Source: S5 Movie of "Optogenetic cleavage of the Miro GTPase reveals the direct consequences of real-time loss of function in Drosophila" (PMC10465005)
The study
Miro is a mitochondrial outer-membrane GTPase that links mitochondria to microtubule motors. The authors built Split-Miro, a version joined by the LOV2-Zdk1 pair, which comes apart in blue light, and test what mitochondria do when it is cut in Drosophila S2R+ cells and in flies.

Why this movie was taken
It is the control for blue-light imaging. The S2R+ cell expresses mCherry-tagged wild-type Miro (red), which has no light-sensitive joint, plus EGFP fused to the Zdk1-MiroC membrane anchor (green), which labels mitochondria. One panel, live confocal imaging. The 561-nm laser is used for about 1 min (red), then the 488-nm laser for 7 min (green), so the colour change is a change of laser and marker. About 1 frame per second; printed clock 0 to 496 s. Cells in these transport experiments were treated with cytochalasin D to make them extend processes; the caption does not repeat this. No scale bar.

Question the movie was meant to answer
What do the shape, arrangement and movement of mitochondria look like over time in this control cell, before and during blue light?

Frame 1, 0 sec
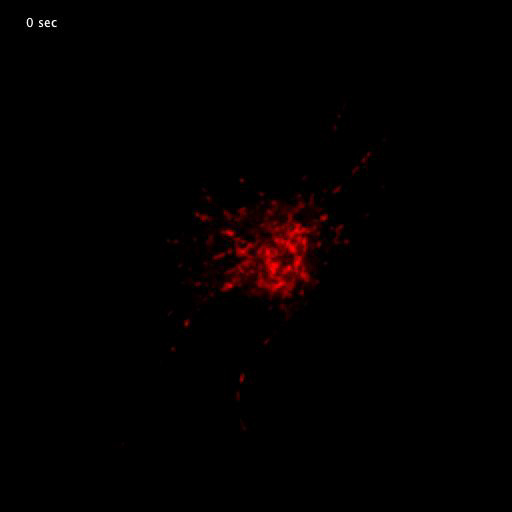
The mitochondria of this S2R+ cell carry mCherry-tagged wild-type Miro, a GTPase anchored by its C-terminus in the outer membrane. From other work, Miro recruits adaptors such as Milton/TRAK, which engage kinesin-1 and dynein, so mitochondria can be hauled both ways along microtubules. In cytochalasin D-treated S2 cells, loss of actin lets microtubules push out thin processes, mostly with plus ends outward, so kinesin generally carries cargo to the tips and dynein brings it back.

Because this Miro has no LOV2-Zdk1 joint, blue light should leave the motor link whole. The cell therefore tests whether the illumination itself, through phototoxicity for instance, alters mitochondrial shape or transport.

Before blue light, most mitochondria are crowded in the cell body as a dense mesh of short, overlapping tubules, too tightly packed to tell whether they are fused together. Around its edge lie separate rods and dots, some pointing outward, and a few small mitochondria sit in single file far from the soma, presumably inside thin processes whose membrane is unlabelled. This spread suggests that transport has been delivering mitochondria outward, but one frame cannot show which are moving now. The isolated ones will be easiest to follow.

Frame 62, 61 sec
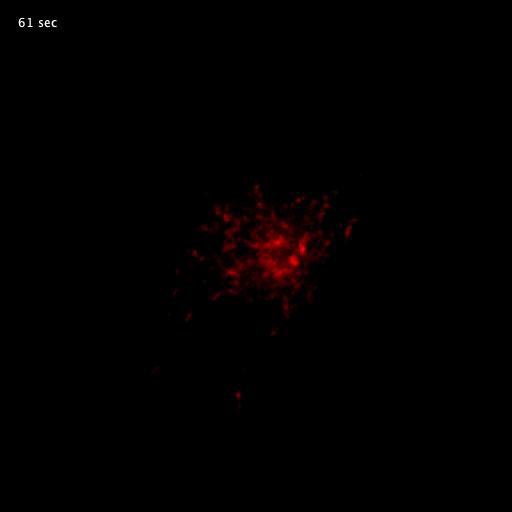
Mitochondria are already being hauled both ways along the processes before any blue light, which fits active Miro-linked motor transport. In the lower-left process, two run toward the soma between about 10 and 41 s, one pausing from 16 to 21 s on the way, and another moves outward at about 50 s. In the lower process, one comes in between about 14 and 30 s and another between 43 and 60 s. Such steady movement along a line suggests dynein for the returns and kinesin for the outward steps, since random jiggling would hardly carry organelles so far.

The opposite, upper process empties by about 30 s and holds only a few mitochondria afterward. Its file moves inward until about 12 s, partly outward to about 20 s, then inward again. mCherry dims by only about 40% over the minute, and mitochondria remain visible in the lower process, so most of this file was probably retrieved to the soma rather than lost to bleaching.

The somatic mass stays dense while the rods and dots around it rearrange, with no lasting fragmentation or collapse. This mobile state is the baseline for judging the effect of 488-nm light.

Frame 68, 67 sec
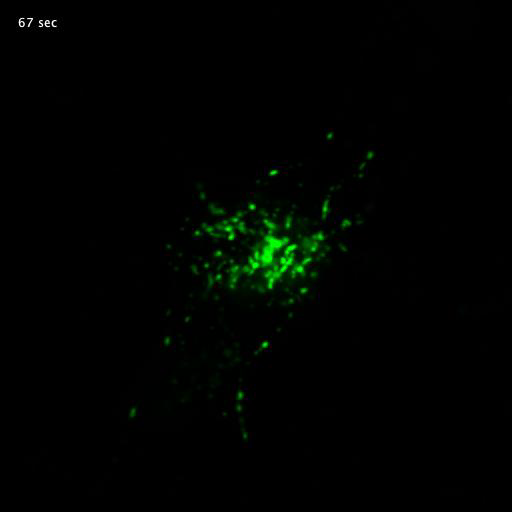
Mitochondria keep travelling both ways in the first seconds of 488-nm light, as expected if wild-type Miro still holds the motor link. EGFP-Zdk1-MiroC shows one mitochondrion leaving the soma's upper side and running steadily outward from about 64 to 67 s, covering several of its own lengths, probably on kinesin. Near the base of the lower process, another sits almost still until about 64 s, then runs back toward the soma, probably on dynein. A third, beyond the soma's upper edge, hardly moves, so it may be docked or between runs.

The marker now shows mitochondria as separate rods and dots, but they already look so in the first EGFP frame. A one-second jump at the laser switch points to a different label, or focal plane, rather than light-induced fragmentation. EGFP also shows a few mitochondria strung along the upper process, so that process was thinned by retrieval but not wholly emptied. Five seconds is too short to rule out slower phototoxicity.

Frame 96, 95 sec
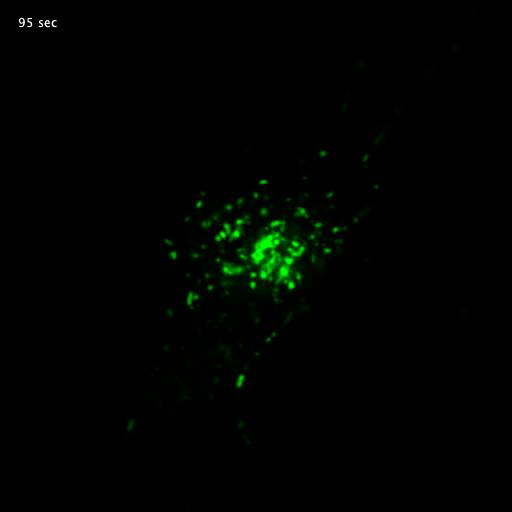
Mitochondria keep shuttling along the processes about half a minute into 488-nm light, so the motor link still appears to work. In the lower process, two travel inward together from about 73 s and separate near 78 s, and the leading one reaches the base by about 84 s. Another then runs outward from about 85 s to join those still in the middle stretch by 90 s. One near the far end barely moves throughout, so moving and stationary mitochondria share the process.

At the soma's lower-left side, one mitochondrion returns from 67 s, speeding up after about 72 s. It meets another at the base of the process at about 82 s. One of the pair then heads outward, pausing at 87-89 s before running fast to 95 s. This suits dynein and then kinesin, but their contact hides whether the newcomer reversed or the two exchanged places.

The mitochondrion beyond the soma's upper edge stays put until about 86 s, then shifts somaward. It was evidently paused rather than permanently docked.

The core reshuffles but stays clustered. Short rods, including an elongated mitochondrion or tight group beside it from about 76 s, persist among the dots, giving no clear sign of progressive light-induced fragmentation so far.

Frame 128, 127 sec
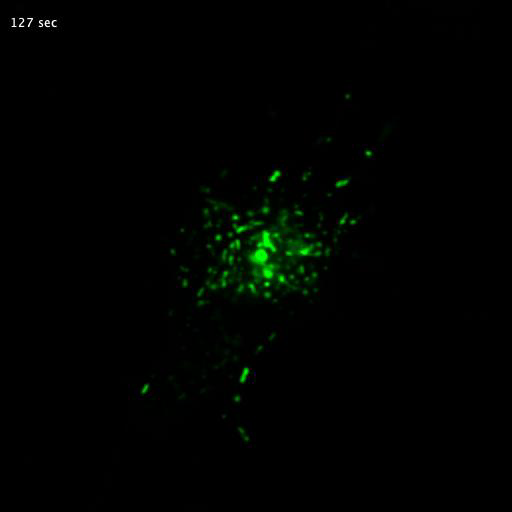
Mitochondria continue moving both ways about a minute into 488-nm light, and one reverses. The lone mitochondrion at the lower left, outward bound at 95 s, runs on until about 102 s. It turns within two seconds and comes back toward the soma through about 123 s, passing the point it held at 95 s and slowing over the last few seconds, and ends with only a small outward step. Such a reversal suggests a switch from kinesin- to dynein-led movement along the same track. The return is much slower than the outward run.

In the lower process, a bright mitochondrion keeps nearly the same place while fainter ones rearrange around it, so blue light has not set everything in motion or stopped it. More rods and dots occupy the soma's upper margin and process.

The somatic core loosens, leaving a compact round body by about 116-127 s among separate rods. That body could be a tight cluster, a rounded mitochondrion or a focus effect; local light stress is possible, but the persisting rods argue against wholesale fragmentation.

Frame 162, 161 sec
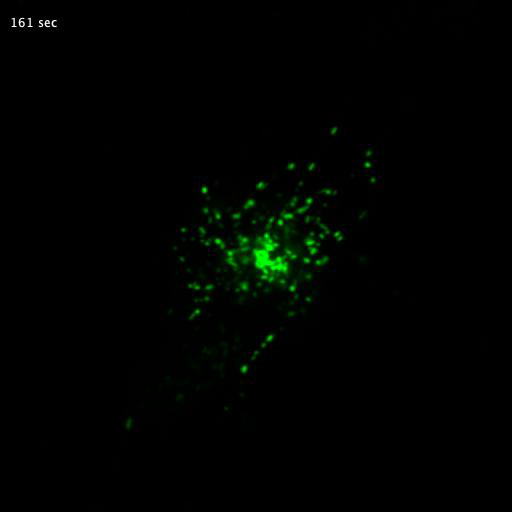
Mitochondria still make long runs in both directions about 100 seconds into 488-nm light, so the wild-type Miro link evidently remains functional. The lone mitochondrion at the lower left runs outward again from about 129 s, covering about one soma width in ten seconds, and passes beyond the imaged field by about 140 s. A mitochondrion of similar look re-enters at about 143 s and returns through 161 s, at less than half the outward speed until about 158 s and then faster. This is probably the same organelle switching from kinesin-led to dynein-led movement, although the turn itself is out of view.

Pausing is local. Beyond the soma's upper edge, one mitochondrion holds its place from about 133 s while a slender neighbour shifts somaward and others come and go. In the lower process, another sits far out from about 140 to 157 s, then leaves or fades as the proximal file rearranges.

The core's round body becomes an irregular group of dots and short rods by 161 s, favouring a tight cluster over one swollen mitochondrion. Small dots are plentiful, but short rods remain, so progressive fragmentation is not evident.

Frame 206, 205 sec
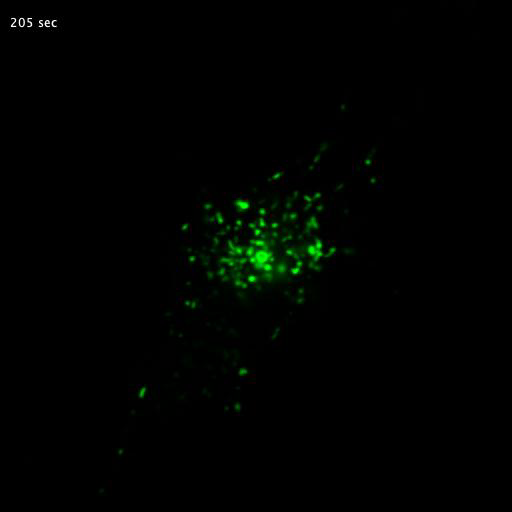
Long-range transport continues through about 145 seconds of 488-nm light, so wild-type Miro still appears to couple mitochondria to motors. The lower-left mitochondrion returns at speed almost to the soma by about 173 s, turns within two seconds, and runs back out the whole length of the process by about 185 s, its fastest run so far. It turns again at the far end, creeps somaward from about 188 to 196 s and then speeds up through 205 s. Repeated turns by one organelle suggest that kinesin and dynein stay attached together and take turns.

In the lower process, one mitochondrion keeps its place while the file nearer the soma thins, and another runs inward past it between about 187 and 195 s. This suggests anchoring or balanced motors rather than general arrest.

Beyond the upper right of the soma, neighbours form one bright body around 183-190 s, then appear as two by 198 s. This could be passing contact or brief fusion; a shared outer-membrane label cannot distinguish them.

The core's round body returns, ring-like at 176 and 205 s. A swollen or ring-shaped mitochondrion is possible, as is a group around a gap. Local light stress remains possible, but rods persist elsewhere.

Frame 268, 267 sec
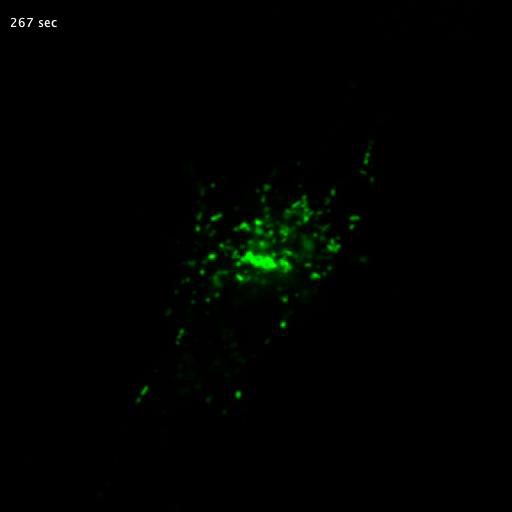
Mitochondria are still hauled along the processes after about 200 seconds of 488-nm light, so wild-type Miro still appears to hold the motor link. In the lower-left process, the rod seen at 205 s runs somaward to about 209 s, then creeps and stalls nearer the soma by about 232 s. Farther out, several smaller mitochondria pass in both directions: some run outward between about 205 and 222 s, and others return from about 234 s. A bright rod moves outward at 243-248 s and comes back part of the way by about 262 s.

The mitochondrion long held in the lower process moves at last: it runs outward between about 216 and 222 s, then drifts part of the way back by about 237 s. Its hold was therefore reversible. Between about 256 and 262 s, another runs inward from beside the far position.

At the soma's upper right, mitochondria line up into a beaded file by 236-246 s. By 267 s the part nearest the soma has emptied, leaving beads farther out and a group at its base. Several mitochondria probably share one microtubule bundle.

The core's round body becomes lobed, then broadens into an irregular bar, which favours a changing cluster. A dimmer patch beside it, from about 215 s, is unexplained; stress or defocus could contribute. Rods persist, without progressive fragmentation.

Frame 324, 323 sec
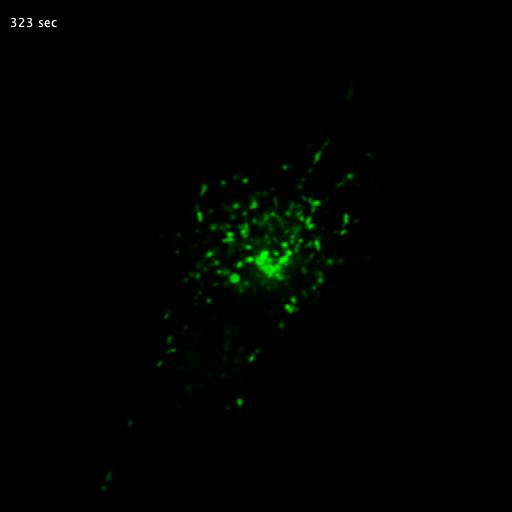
Long-range transport persists after more than four minutes of 488-nm light, so wild-type Miro still appears to couple mitochondria to motors. In the lower-left process, a bright rod edges somaward until about 297 s, turns outward and meets a waiting pair at about 301-302 s, so the longer bright rod seen afterward is a group. Members then part. One travels to the far end of the field between about 309 and 319 s, probably on kinesin, and turns back from about 320 s. A second follows it outward until 323 s. Others go inward, and a small one stops by about 312 s and then keeps its place.

In the lower process, two mitochondria move outward between about 284 and 295 s, one faster than the other, while the distal one stays nearly fixed. More mitochondria fill the stretch behind it by 304-314 s, so transport continues past a locally held organelle. Above the soma, beads and a thin streak with a bulge lie along a line, either several mitochondria in file or one stretched by motors.

The core loosens into dots and short rods. A smooth, round body persists at its edge from about 301 s, which suggests one swollen mitochondrion and possibly local stress, but rods elsewhere argue against cell-wide fragmentation.

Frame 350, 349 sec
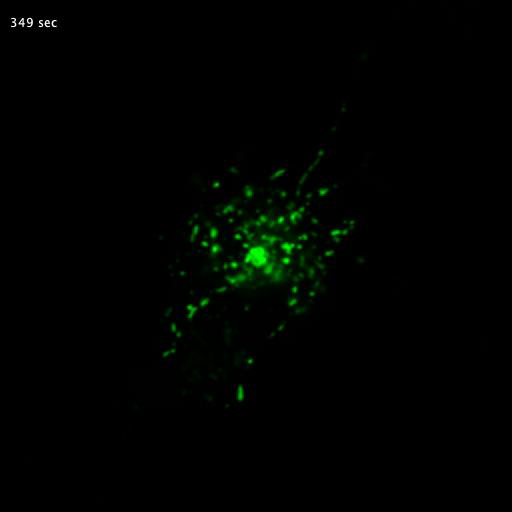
Mitochondria still make long, directed runs nearly five minutes into 488-nm light, so wild-type Miro evidently still couples them to motors. In the lower-left process, the outermost mitochondrion or tight pair travels steadily somaward from 323 to about 346 s, probably on dynein, then joins others closer to the soma. By 349 s the distal stretch is empty, while a file of rods, including a forked one, links the proximal process to the soma. In the upper process, the opposite happens: one mitochondrion parts from a bright rod at about 328 s and runs outward until about 334 s, probably on kinesin.

In the lower process, a mitochondrion runs outward to the long-stationary distal one by 336 s; one seems to draw back by 349 s, though their contact leaves identity uncertain. The distal one ends up elongated, which could reflect brief fusion, rotation or close contact. A long, thin streak with a bead at its outer end now leads from the soma's upper side, perhaps a tubule drawn out by motors.

The smooth round body loses its shape by 332-336 s, weakening the case for lasting swelling. The core gathers into a lobed mass by 345-349 s, probably another transient cluster.

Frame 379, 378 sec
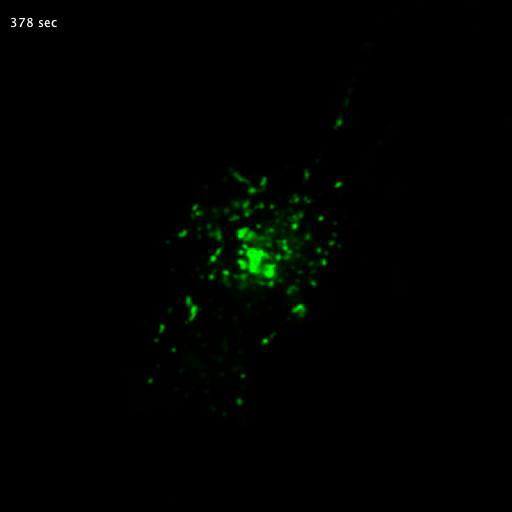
Mitochondria keep shuttling more than five minutes into 488-nm light, so wild-type Miro still appears to couple them to motors. In the lower process, a small mitochondrion moves inward until about 367 s, turns, goes outward until about 372 s and then stops, probably through a change from dynein- to kinesin-led movement. The distal mitochondrion is compact again by 354 s, about one length farther out, and barely moves afterward. Its elongation was brief, which favours rotation, stretching or passing contact over lasting fusion.

In the lower-left process, the file reaching the soma clears by 364 s, while the forked group compacts and stays put, later lengthening. A small mitochondrion farther along also keeps its place. Beyond it, another runs outward until about 372 s, then stalls, repopulating the stretch that had emptied.

The thin upper streak breaks into separate beads by about 364 s. This suits a loosening file, although a drawn-out tubule could also have divided.

The round core opens into a bar with separate lobes, again favouring a reshaping cluster. Long rods at the soma's upper edge argue against progressive fragmentation.

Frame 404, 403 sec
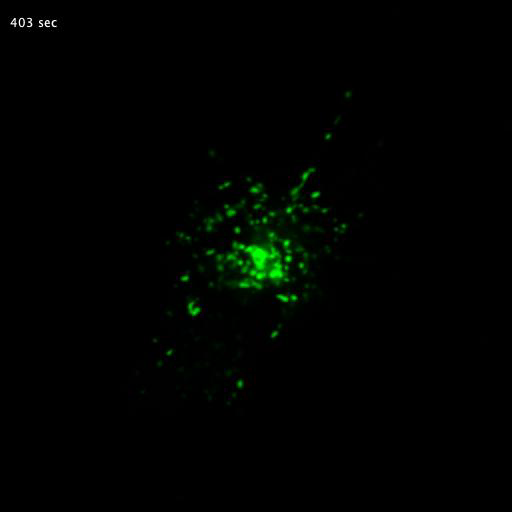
Mitochondria keep running both ways nearly six minutes into 488-nm light, so wild-type Miro still appears to couple them to motors. In the lower process, the clearest run begins beside the distal mitochondrion: a bright partner separates from it at about 389 s and travels all the way to the soma by about 401 s, probably on dynein. The distal one itself shifts slightly somaward by about 386 s, then holds, as if its anchor slipped and caught again.

In the lower-left process, the outermost mitochondrion steps outward at about 383 s, waits until 390 s, then returns by 399 s. A neighbour nearer the soma makes a full reversal meanwhile, out from 382 to 388 s and back by about 396 s. It comes to rest against the stationary forked group, which then looks hooked, so the hook may be several touching mitochondria.

In the upper process, beads form an almost continuous file by 390 s. Its inner part then draws toward the soma and becomes a thin, beaded streak by 403 s, either several mitochondria in line or one tubule under tension.

The core remains a lobed cluster among more separate dots. The soma's long upper rod is gone by 403 s, through division or tilting, but elongated forms elsewhere argue against cell-wide fragmentation.

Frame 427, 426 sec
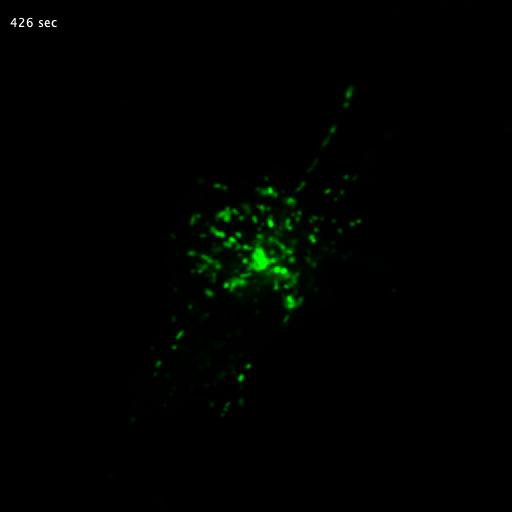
Mitochondria are still being hauled through all three processes after six minutes of 488-nm light, so wild-type Miro still appears to couple them to motors. In the upper process, the thin streak stretches farther out by 407 s, breaks into separate beads by 411 s, and by 426 s is replaced by a spaced line of thin rods reaching the far bead. This favours several mitochondria in file over one drawn-out tubule, though division is possible.

The hooked lower-left group comes apart by 407-411 s, so it was probably several touching mitochondria rather than one curled organelle. Its members move in to the soma's edge by about 418 s. A rod then runs outward from there through 426 s, probably on kinesin, and may be one of them. It heads past a small mitochondrion that keeps its place.

In the lower process, the distal mitochondrion stays held while another runs outward to its side between 422 and 426 s. A clump builds at the base, perhaps awaiting tracks or a motor switch.

The core persists as a smaller compact cluster. Short rods look plentiful around it, but their share stays within its earlier range, so mitochondrial shape shows no clear trend.

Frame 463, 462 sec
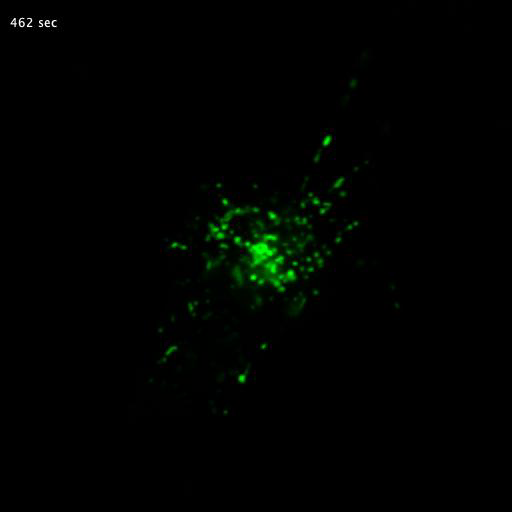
Dynein-led returns and a reversal are now the clearest events, so wild-type Miro probably still couples mitochondria to both motors more than six minutes into 488-nm light. In the lower-left process, a rod runs outward fast until about 431 s, slows, and turns at about 447 s. It comes back slowly until about 457 s and then faster, which makes it the curved rod nearer the soma at 462 s. This looks like a gradual handover from kinesin to dynein rather than an instant switch.

In the upper process, the far mitochondrion moves somaward until about 432 s, waits, then edges outward again by 445 s. The long rod near the base at 444 s is a separate group. From about 456 s a bright mitochondrion leaves the far position and runs inward through 462 s, while its partner moves outward, so neighbours on one track can travel opposite ways. Beside this process, scattered dots become a second file, probably along another microtubule bundle. The distal mitochondrion in the lower process stays held, while the clump at its base disperses or defocuses.

The core broadens among many dots, and an arched file or tubule and short rods persist beside it.

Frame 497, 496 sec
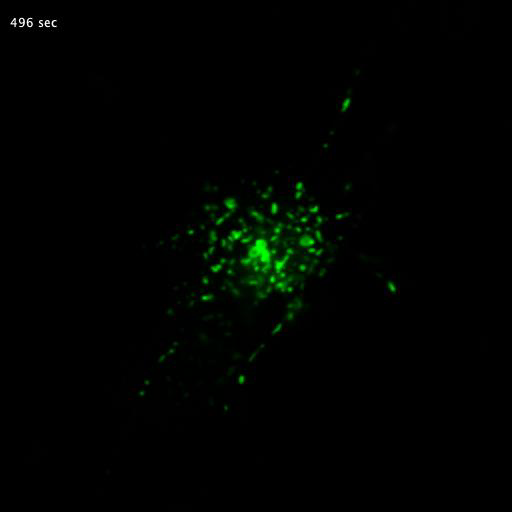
Wild-type Miro probably still couples mitochondria to both motors after about seven minutes of 488-nm light. The clearest run is in a process to the right of the soma: a mitochondrion runs outward at about 464-467 s, creeps inward to 479 s, advances quickly by 485 s, stalls until about 488 s, then moves closer through 494 s. Kinesin and then dynein probably drive it, with a brief pause.

In the upper process, a mitochondrion returns to the base by about 470 s. A beaded file fills the track by 490 s and thins again, leaving a bright member far out. In the lower-left process, the returning rod slows and stops near the soma by about 475 s. In the lower process, a neighbour reaches the distal mitochondrion by about 470 s, stays against it, and departs inward from about 488 s, which favours contact without lasting fusion. The distal one remains anchored.

The arched file disperses by 468 s, so it was probably several mitochondria. The 496 s frame follows a blank one and differs from 494 s as much as views tens of seconds apart, so its two round bodies at the soma's edge and the bright mitochondrion at the right cannot be joined to earlier ones. Short rods remain plentiful. In this one cell, the illumination caused neither general transport arrest nor wholesale fragmentation.

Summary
Miro links mitochondria to adaptors that engage kinesin and dynein; in processes with plus ends outward, these generally drive outward and return runs. This cell carries wild-type Miro with no light-sensitive joint. During 0–61 s, before blue light, mCherry-Miro shows a dense somatic mesh, and mitochondria already run inward (10–41 s lower left, 43–60 s lower process) and outward. From 62 s, EGFP-Zdk1-MiroC resolves separate rods and dots around a bright core. One mitochondrion runs outward at 64–67 s. In the lower-left process, what is probably one organelle goes out and back repeatedly: turning at 102 s, beyond the field at about 140 s, near the soma at 174 s and far out at about 186 s. Other reversals follow at about 320, 388 and 447 s, and full-length inward runs at 323–346 and 389–401 s. Pausing stays local: one mitochondrion in the lower process is held for minutes while others move past. The core repeatedly reshapes, round at 127 s, a bar at 267 s and lobed at 403 s, while short rods persist.

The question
The movie answers this largely for movement and partly for shape. Before blue light, mitochondria run both ways along the processes, and they still do so to the end (127–186, 389–401 and 464–494 s). The pattern of mitochondria rearranges as fast late in blue light as early: similarity between frames five seconds apart stays level. In the companion Split-Miro movie (S4) the same measure rises steadily, so that cell slows while this one does not. During blue light this cell keeps a clustered core, scattered rods and dots, and files along processes. Roughly one in five separate organelles is elongated, with no trend, but this simple measure did not clearly detect the shape change in S4, so it is weak evidence on shape. The comparison across 61–62 s is also weak because marker and contrast change together. The 496 s frame follows a blank one and does not continue smoothly from 494 s. There is no scale bar, mCherry-Miro is not seen during blue light, and each condition is one cell.

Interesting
1. A mitochondrion in the lower process is held from about 135 to 215 s, runs outward at 216–222 s, and one at the distal site then stays nearly fixed from about 237 to 494 s apart from small shifts, while neighbours arrive and leave. A small one in the lower-left process also keeps its place from about 312 s. They may be anchored or held by balanced motors. I am fairly sure of the holding and that it can be released, not the cause. Faster imaging with labelled microtubules, plus depletion of candidate tethers, would test this.

2. In the lower-left process, outward runs are mostly about twice as fast as returns, or more, and several returns start slowly and then speed up (143–173, 188–208 and 447–463 s), while turns at 102 and 174 s take only about two seconds. This could reflect motor competition or delayed switching. I am moderately sure of the pattern, but it rests on few events, and perhaps mainly one organelle. Kymographs from many cells, with kinesin or dynein partly reduced, would test it.

3. The core alternates between round, ring-like, bar and lobed forms, and a smooth round body lasts from about 301 to 333 s before losing its shape. In the Split-Miro movie, large round bodies instead persist for minutes. Those here are probably changing clusters, but local swelling or an effect of the expressed proteins is possible; in fly neurons, extra wild-type Miro alone can alter mitochondrial shape and transport (PMC4211407). I am unsure. Matrix and membrane-potential dyes, z-stacks, lower expression and dark controls would separate these.

